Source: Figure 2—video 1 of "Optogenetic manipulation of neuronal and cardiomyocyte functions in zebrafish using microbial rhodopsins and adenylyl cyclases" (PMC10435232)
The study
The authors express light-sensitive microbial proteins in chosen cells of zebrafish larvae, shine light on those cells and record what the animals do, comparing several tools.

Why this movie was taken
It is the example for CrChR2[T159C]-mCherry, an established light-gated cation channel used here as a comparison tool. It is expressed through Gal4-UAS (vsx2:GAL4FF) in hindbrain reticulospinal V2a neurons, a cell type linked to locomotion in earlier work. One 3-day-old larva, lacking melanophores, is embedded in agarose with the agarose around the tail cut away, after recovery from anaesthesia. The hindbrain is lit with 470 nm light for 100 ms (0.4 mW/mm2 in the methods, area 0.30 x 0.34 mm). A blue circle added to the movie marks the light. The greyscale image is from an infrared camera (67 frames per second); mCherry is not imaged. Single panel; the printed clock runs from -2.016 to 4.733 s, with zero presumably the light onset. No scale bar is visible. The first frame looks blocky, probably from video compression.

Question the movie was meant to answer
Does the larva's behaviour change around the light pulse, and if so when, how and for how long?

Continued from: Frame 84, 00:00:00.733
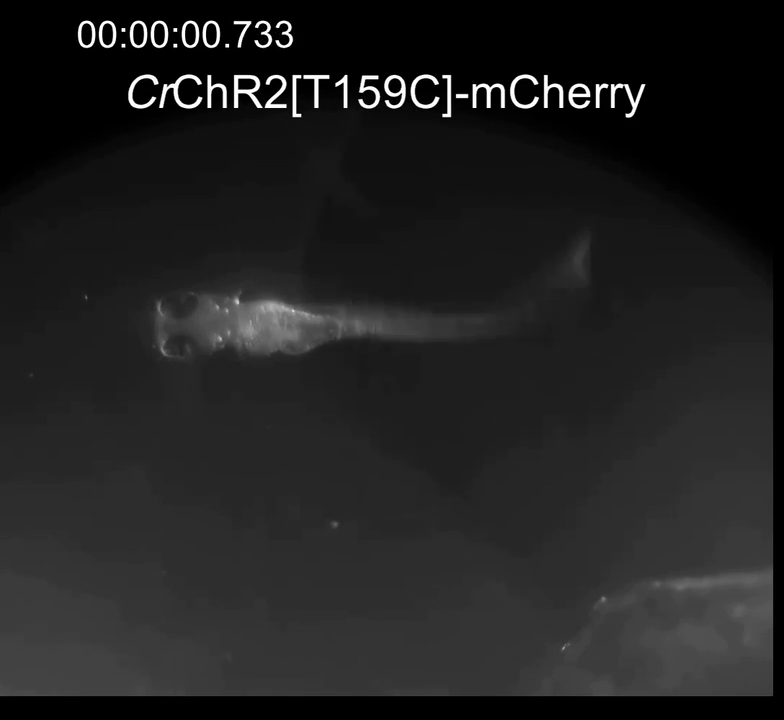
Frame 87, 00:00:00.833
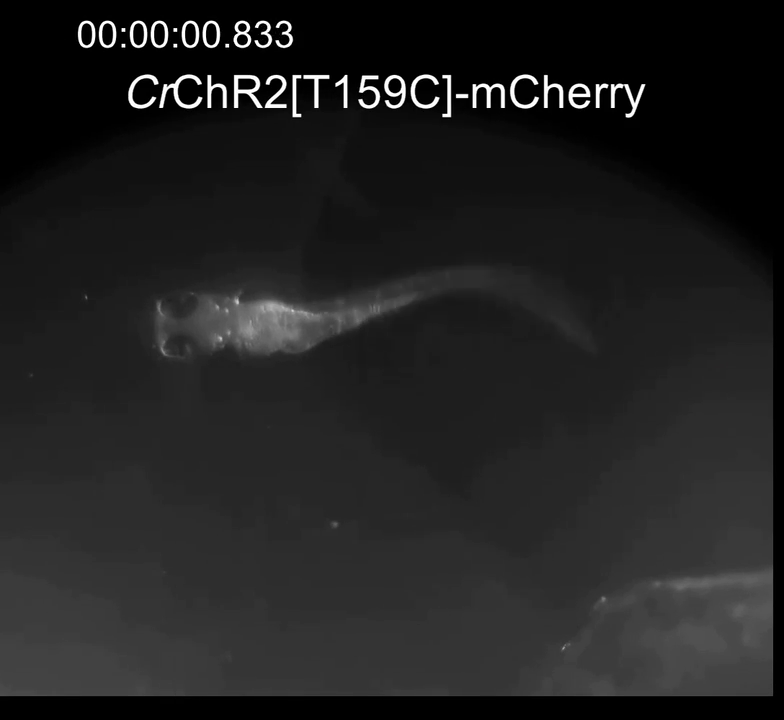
The larva is still swimming about 0.7 s after the light ended, so its hindbrain and spinal circuits are still recruiting trunk muscle on alternating sides. The tail tip, flicked to one side at 0.733 s, has curled back to about the body axis by 0.766 s, while the middle of the tail leans out. At 0.800 s the posture is nearly the same. By 0.833 s the tail base itself leans out and the far half arches back just across the axis. The base's iridophores look sharp then, probably because that segment is slow near the end of its swing while the far half still blurs.

This arch resembles those at 0.633 to 0.666 s. A recurrence of about 0.17 to 0.20 s would fit roughly 24 to 25 Hz if beats are slightly undersampled, and the near-repeat again falls at its regular place in the sequence. The tail base leans out about 6% of body length to the same side as before and passes the resting line by only about 1% on the other, so the beat is lopsided near the trunk. Bends stay large, so the rhythm shows no clear decline long after CrChR2[T159C] should have closed.

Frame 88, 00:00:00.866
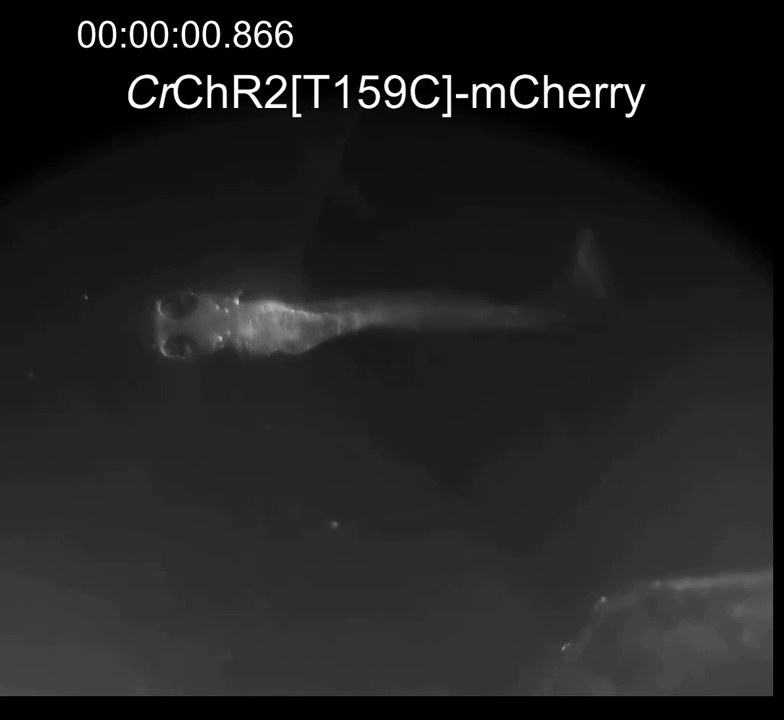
The larva is still swimming about 0.75 s after the light ended, its spinal circuit carrying the tail through another large reversal. At 0.833 s the tail base leaned to one side and the far half arched back across the axis. By 0.866 s the base and middle lie nearly in line with the trunk, and the tip is bent sharply to the side the base had leaned toward. The first bend could be the same wave after travelling tailward, although intermediate stages are missing. The blurred middle and almost invisible stretch before the tip suggest these segments are moving fast.

This posture resembles those at 0.266, 0.566 and 0.733 s, so the beat sequence is repeating rather than breaking into irregular struggling. The latest recurrence, 0.13 s, still fits roughly 23 Hz if beats are undersampled. The tip swing remains wide, so the circuit still recruits trunk muscle strongly, probably through self-sustaining activity, with no visible sign of the bout ending.

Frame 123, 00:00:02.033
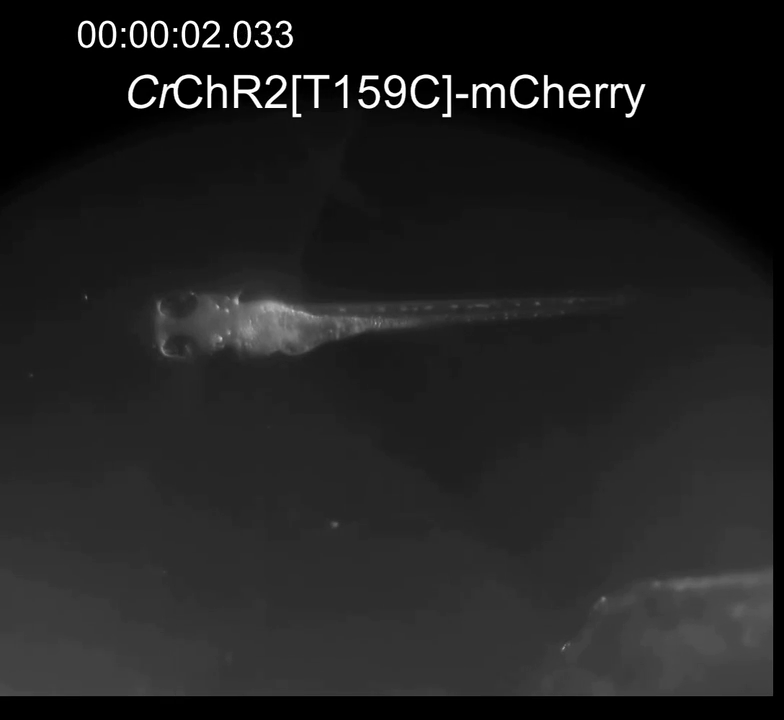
The larva has stopped swimming: its hindbrain and spinal circuits have wound down the bout, and the trunk muscles no longer bend the tail. Beating stays large to 0.966 s, is smaller at 1.000 and 1.033 s, and leaves only a shallow S with little blur at 1.066 s. By 1.100 s the tail is straight, and it looks the same through 2.033 s, with sharp iridophores back within about 1% of body length of the pre-pulse line. The drive to muscle therefore fell away over roughly 0.1 s, a few beats at the likely rate, rather than fading through the bout.

The bout lasted about 1.0 s and outlasted the 100 ms light by nearly as long. With CrChR2[T159C] presumably closed long before, the stop probably reflects network excitation falling below what the rhythm needs, or active termination. In other work, lampreys have reticulospinal stop cells, and medullary V2a neurons can halt locomotion in mice (PMC10098025), so even cells of the driven class could take part. The tail cannot distinguish these. The return to rest argues against lasting activation of the locomotor circuit.

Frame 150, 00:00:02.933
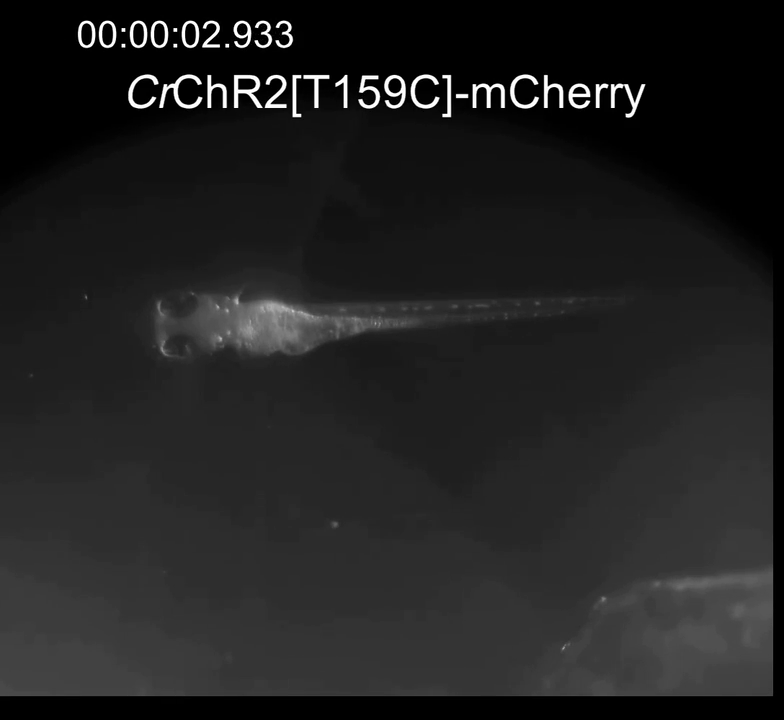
The larva stays at rest: from 2.033 to 2.933 s its tail keeps the same straight line, with the iridophores in place and no beat or slow lean to either side. Quiet has now lasted about 1.8 s since the tail straightened at 1.100 s, so the bout really ended rather than pausing.

The hindbrain and spinal circuits therefore show no visible rebound or second bout, and left and right muscle tone is probably low or balanced again. With about two quiet seconds before the pulse as well, the single bout is bracketed by rest, which makes a chance spontaneous swim less likely, though one trial cannot exclude it.

Rest does not show that the V2a neurons have fully recovered. They could be back to baseline or still less excitable after the bout, and only a second pulse would tell.

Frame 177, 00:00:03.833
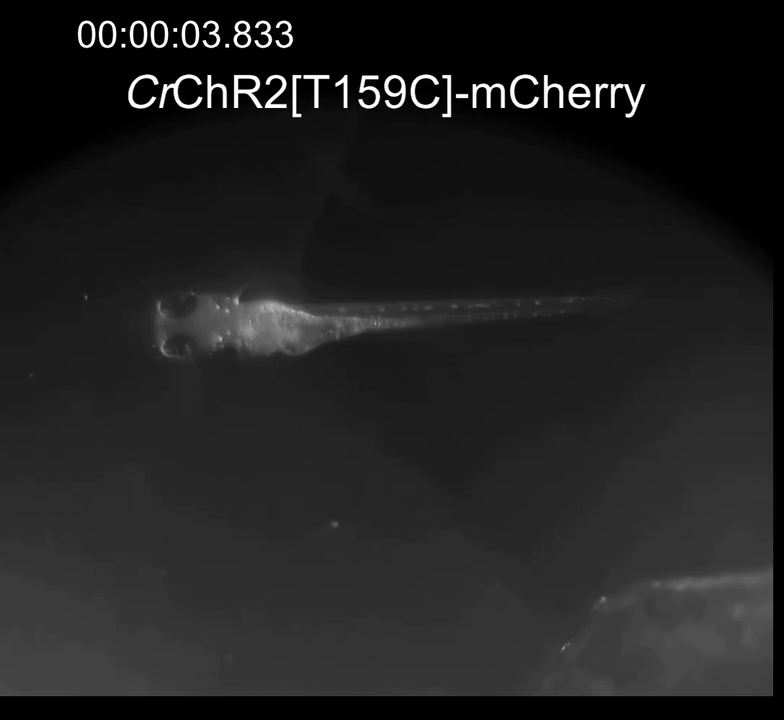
The larva stays at rest: from 2.933 to 3.833 s the trunk and tail keep the same straight line, the iridophores hold their places and no light marker appears. The slightly clearer tail tip reflects compression, not movement.

Quiet has now lasted about 2.7 s since the tail straightened at 1.100 s, longer than the two-second baseline before the pulse. The hindbrain and spinal circuits therefore seem to have answered one pulse with one bout and then settled, with no sign of repeated bouts from a lasting rise in excitability. This also makes continued strong depolarization by CrChR2[T159C] less likely, although a small residual current, or V2a firing too weak to recruit trunk muscle, would not show in the tail.

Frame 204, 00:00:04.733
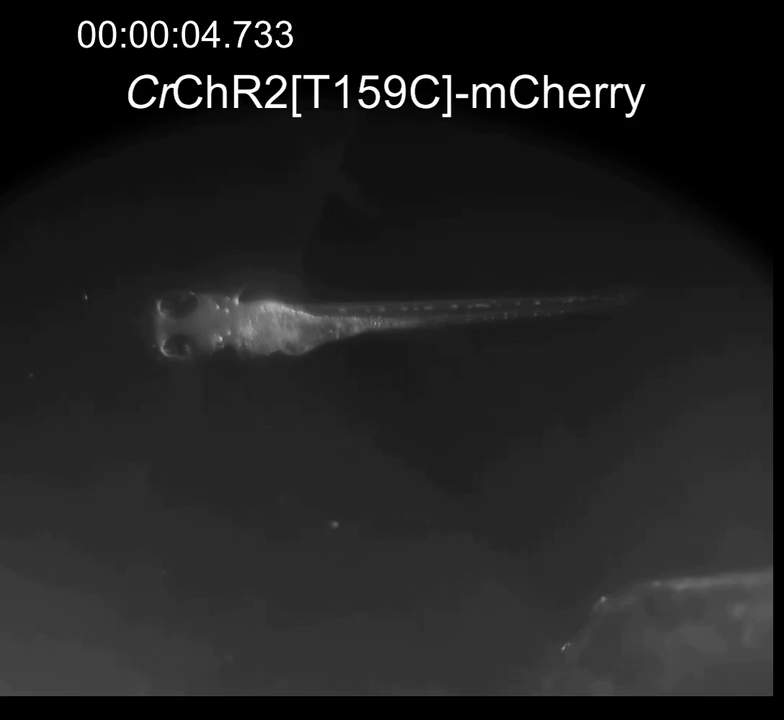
The larva stays at rest to the end of the movie: from 3.833 to 4.733 s, and on to the last frame at 5.000 s, its trunk and tail keep the same straight line, with no beat, lean or new light marker. Quiet has lasted about 3.6 s by 4.733 s, so the hindbrain and spinal circuits show no sign of a delayed second bout.

In this trial, then, the 100 ms pulse was followed within 33 to 66 ms by one bout of alternating tail bends, which lasted about 1.0 s and ended in lasting rest. This fits V2a neurons, depolarized by CrChR2[T159C], acting as a trigger for swimming that hindbrain and spinal circuits then probably sustained and ended by themselves. The movie does not record V2a firing, and alone it cannot exclude a response to the light itself or a chance bout. In a companion study, larvae with another channelrhodopsin in these neurons moved in about 74% of trials after a 100 ms pulse, and siblings without it in about 9% (PMC10435233), which makes both less likely.

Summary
In other work, reticulospinal V2a neurons are excitatory hindbrain cells that drive spinal locomotor circuits, where cross-inhibition makes left and right trunk muscle contract alternately. Here 470 nm light should open CrChR2[T159C] and depolarize these cells; only the tail reports the result.

The larva held its tail straight from -2.016 s to light onset at 0.000 s, and still at 0.033 s. By 0.066 s, with the light on, the tail was strongly bent. Bends then reversed repeatedly, often with opposite curves along one tail, which supports alternating muscle drive rather than a twitch, most likely swimming. The light marker was gone by 0.133 s, yet bends were still large at 0.966 s. They shrank within about 0.1 s to a shallow S at 1.066 s, and the tail was straight by 1.100 s and at rest in every frame to 5.000 s.

The pulse therefore probably triggered one bout that hindbrain and spinal circuits sustained and ended, since the channel closes with a time constant of about 50 ms in cultured cells (PMC4047080).

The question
Yes, behaviour changes: the resting larva begins a swimming bout 33 to 66 ms after light onset, keeps beating for about 1.0 s, nearly all of it beyond the light, and returns to rest. The movie answers whether, when and for how long clearly for this trial. The straight tail at -2.016 and 0.000 s, large bends at 0.533 and 0.833 s, and straight tail at 4.733 s show it; the frames at 0.033 and 0.066 s bracket the onset, and those at 1.066 and 1.100 s the end. How it moves is answered partly, because 33 ms steps leave beat rate and wave direction ambiguous. One larva without an opsin-free control cannot prove that V2a activation caused it. Related evidence supports it: flash-evoked startles take about 183 ms on average (PMC8599482), siblings lacking the channelrhodopsin rarely moved in a companion study (PMC10435233), and in this study's bPAC and OaPAC example larvae the tail stayed still throughout a 500 ms, 470 nm pulse to the hindbrain and first moved 2.5 and 3.9 s after its onset.

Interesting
1. Swimming lasts about ten times as long as the light. Recurrent excitation or sensory feedback could sustain it, and active termination could end it. In tadpoles, hindbrain neurons that may match V2a cells excite one another and help maintain swimming (PMC6401594), and spontaneous episodes at 2 to 3 days can themselves last seconds (PMC7029186). The persistence is clear; the mechanism is a guess. Varying pulse length, and recording motor nerves in paralysed larvae, which removes movement feedback, would test it.

2. Across the bout, bends appear to run from the tip toward the trunk, recurring about every 0.15 s. Tailward waves at roughly 23 Hz, undersampled, are the likelier explanation, because larvae of 3 to 5 days beat mainly at 20 to 40 Hz (PMC7029186). Truly headward bends at about 7 Hz, as in struggling, fit the sampled frames equally well. Confidence is moderate; the original 67 frames per second, or preferably several hundred, would settle direction and beat rate.

3. The beat is lopsided. Throughout the bout the tail base swings out to about 6% of body length on one side and passes its resting line by only about 1% on the other. This could mean stronger drive to one side, from uneven expression or illumination, or an asymmetric mount. The asymmetry is clear in this trial, since the frames sample many phases of the beat; its cause is a guess. Faster imaging, mCherry counts on each side and shifting the light across the midline would test it.

